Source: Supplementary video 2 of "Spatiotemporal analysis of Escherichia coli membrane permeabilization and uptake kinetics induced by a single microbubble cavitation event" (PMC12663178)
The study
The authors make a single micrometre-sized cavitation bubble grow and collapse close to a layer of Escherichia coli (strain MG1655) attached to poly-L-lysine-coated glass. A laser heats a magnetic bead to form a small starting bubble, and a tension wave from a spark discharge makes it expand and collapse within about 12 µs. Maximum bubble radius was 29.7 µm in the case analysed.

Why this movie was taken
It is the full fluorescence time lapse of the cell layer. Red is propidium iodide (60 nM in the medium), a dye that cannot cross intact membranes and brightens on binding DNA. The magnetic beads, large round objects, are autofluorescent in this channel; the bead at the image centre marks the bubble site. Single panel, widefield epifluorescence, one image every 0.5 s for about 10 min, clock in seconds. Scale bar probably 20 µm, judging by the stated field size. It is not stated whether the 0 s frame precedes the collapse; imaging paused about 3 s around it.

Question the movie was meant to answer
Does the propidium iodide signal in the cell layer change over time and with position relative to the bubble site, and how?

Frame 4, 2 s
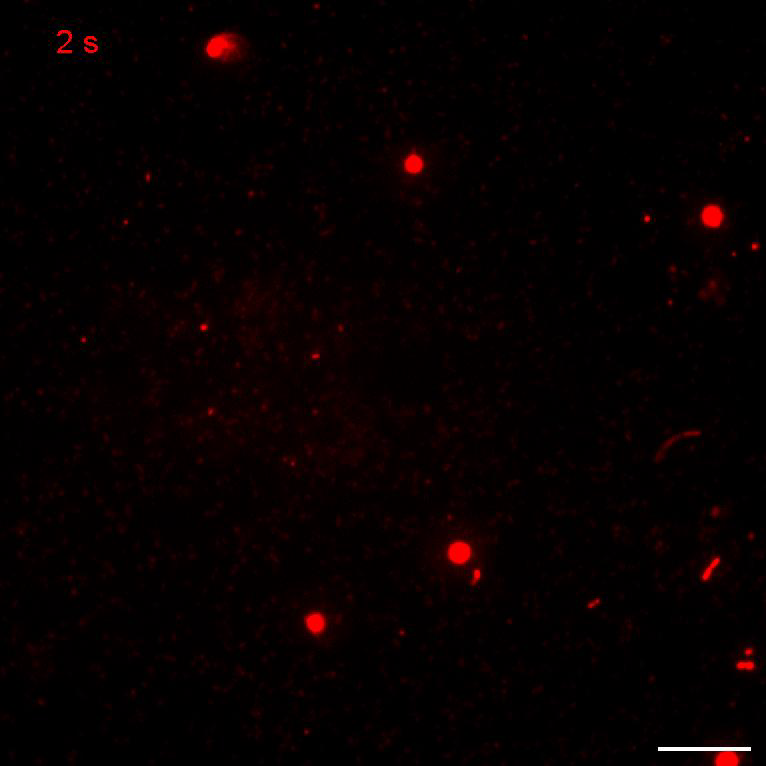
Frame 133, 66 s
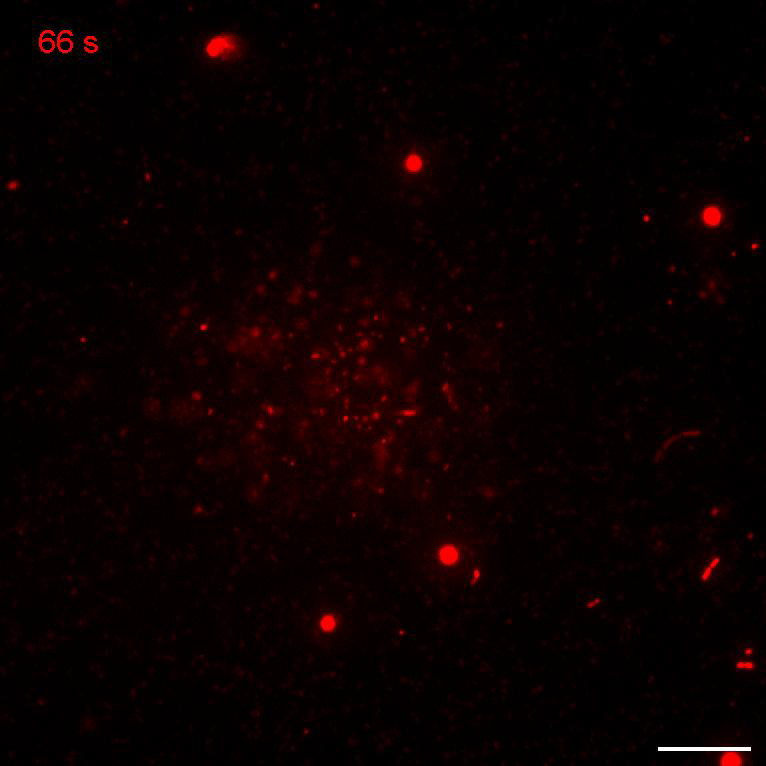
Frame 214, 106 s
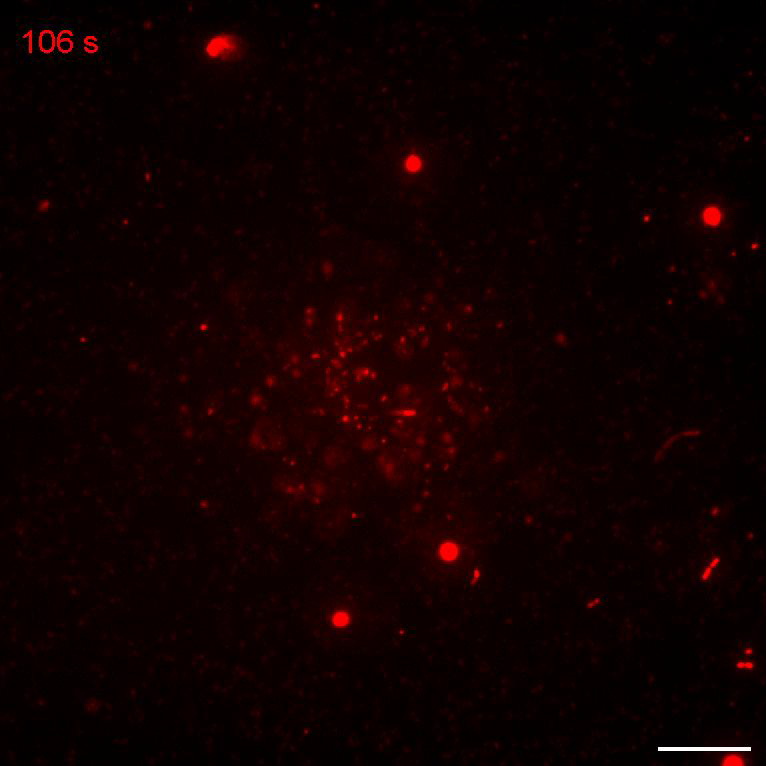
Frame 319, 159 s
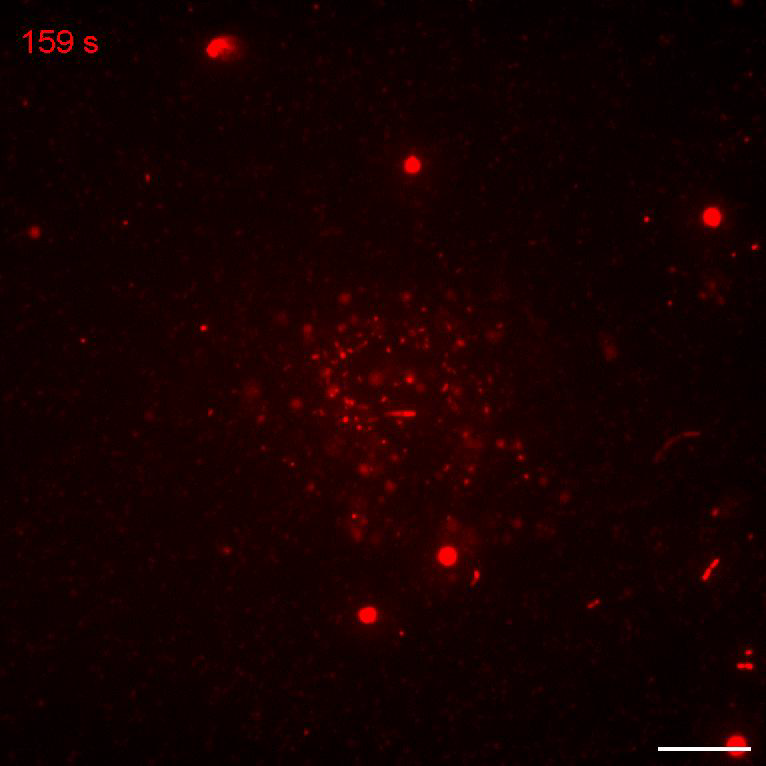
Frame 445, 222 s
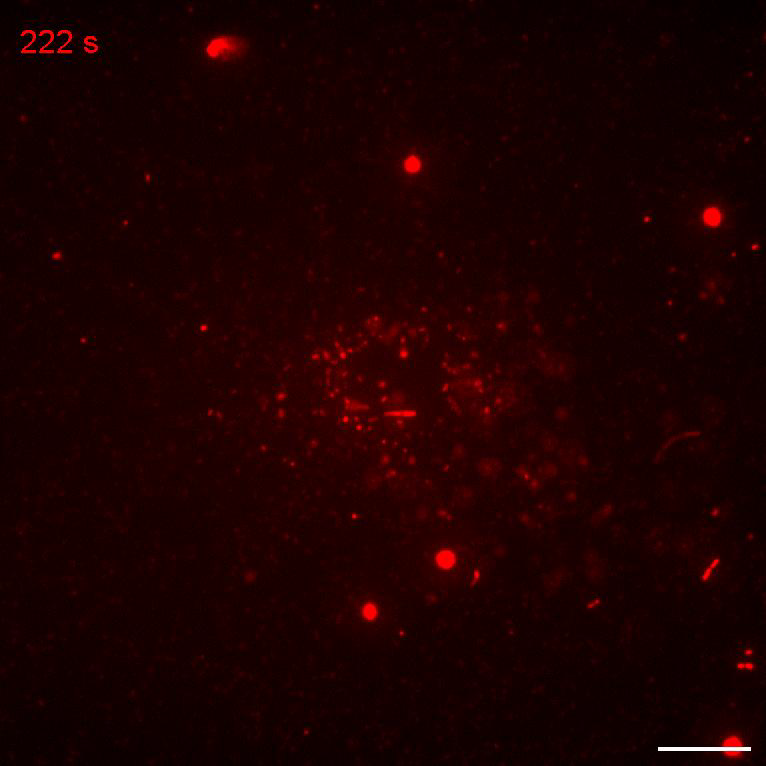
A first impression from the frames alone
Staining runs centre-first, the opposite of what a shared dye shortage would produce. Seen: fixed spots next to the gap brighten within about one to two minutes, while fixed spots farther out climb slowly for several minutes and end dimmer. Established: 60 nM propidium is only about 36 molecules per cubic micrometre, while a bacterial chromosome can bind very many, so a dense patch of leaky cells should deplete dye locally. Inference: if supply by diffusion set the pace, the sparse outer edge should stain first and the crowded rim last. The reverse order suggests that each outer cell's own envelope limits entry, through smaller or fewer breaches or delayed failure. The cell-free gap gives rim cells an inner free edge, which weakens but does not remove the argument.

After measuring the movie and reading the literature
Bacteria nearest the collapsed bubble stain first
After one tiny bubble collapsed beside a layer of bacteria, 24 of 40 damage-dye spots at the edge of the cleared patch were half-bright within two minutes against 18 of 125 spots farther out, an order the source paper already reports and puts down to heavier damage near the bubble.

The decisive tests, changing dye concentration, adding dye later and repeating the event, cannot be run here. This is one event in one compressed movie; the order of staining is seen, its cause is inferred.

The collapse clears a small disc from a confluent layer of E. coli. Propidium then marks breached cells. Among fixed spots measured against their own surroundings, 24 of 40 at 7-15 µm were half-bright by 120 s, against 18 of 125 at 22-45 µm; medians 69 and 244 s. The order holds for four choices of centre, in every quadrant and in a texture measure without spot picking. Display clipping could delay apparent staining only to about 50 s, and spots visible from the start stay constant.

Several measurements temper this. It is a step, not a gradient: beyond 22 µm radius no longer predicts timing. Brighter spots rise earlier, and matching brightness narrows the medians to 151 s against about 240 s, 6 of 13 rim spots against 9 of 64, still a significant difference. Sixteen of 40 rim spots are not fast and 20 of 169 outer spots are.

The interpretation is partly supported. Stained-neighbour number shows no effect at fixed radius, in a test that detects an artificial delay of 5 s per neighbour at 5-8 µm. That speaks against local crowding. It does not exclude shortage over the whole patch, since dye crosses that distance in about a second; if every nearby cell leaked, loading could take up to minutes. Shortage would give the opposite order only if all cells leaked equally; leakier rim cells would win the dye anyway. Graded envelope damage remains the simplest reading. Slow leak and delayed failure are not separated.

The source paper already says that cells closer to the centre fluoresce earlier (Fig. 1D caption) and that permeability falls with distance. PMC5832802 reports faster propidium entry at smaller bubble distance in HeLa cells. What is left is the neighbour test and one question: the paper fits a single rate constant, 0.0046 per second, whereas spots in this movie range from a median of 0.0137 at the rim to about 0.003 far out, and spot-free areas brighten at 0.0034. Background may therefore enter that constant. This is a lead only: rim values scatter widely around it, and raw images are needed.

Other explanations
1. Shared dye shortage sets the order. Predicts slow staining in crowded spots at fixed radius: not seen, with a test able to see 5-10 s per neighbour at 5-8 µm. Not excluded: a patch-wide shortage, which that test misses. The premise 'shortage would give the opposite order' holds only if all cells leak equally; if rim cells are leakier they take dye first, and shortage plus graded damage also gives centre-first (inference). Main cause 5%; modest slowing of outer cells 20%.
2. Brightness, spot choice or display floor. Brighter spots rise earlier (partial r -0.27 at fixed radius) and matching shrinks the gap to 151 against about 240 s, but it stays significant; floor simulation gives about 50 s. Main cause 7%; partial inflation likely.
3. Floating stained cells and haze near the gap: they cross the field (supplement text) and were filtered; the order holds in all quadrants. 5%.
4. Delayed failure instead of slow leak in outer cells: a form of the main explanation, undecided, about 35% for a sizeable share.
5. Harmful material spreading from lysed cells: not tested. 5%.

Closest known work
PMC12663178 (source, opened): the same event, and it states earlier staining near the centre. Left as new: only the neighbour-count test and the zone-by-zone rates.
PMC5832802 (nearest independent paper, opened): HeLa cells beside ultrasound-driven microbubbles; at smaller bubble-cell distance more propidium enters at a faster rate. Same rule; differs in organism and in having no crowded layer around one collapse.
PMC13628624 (opened): single E. coli propidium traces under photodynamic treatment, separating onset from duration; cites Barroso et al. for S. aureus touching a source staining earlier than cells micrometres away. Chemical, not mechanical damage.
PMC9190065 (title and opening only): simulated microbubble collapse near a bacterium-like structure.
The earlier Pandur 2023 single-bubble study cited by the source did not come up in search.

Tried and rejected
Display-floor delay as cause (simulated). Gain or focus drift. Drifting cloud (all quadrants agree). Spot-picking bias (texture). Choice of centre (four tried). Local crowding (positive control; weak at 3 µm and blind to patch-wide shortage). A continuous radial gradient to 45 µm: rejected, flat beyond 22 µm. Exponential fits to the rim from 120 s on were unusable because it had plateaued, and outer fits did not reach a plateau, so half-rise times, relative to each spot's own late level, were used. Automatic gap segmentation failed.

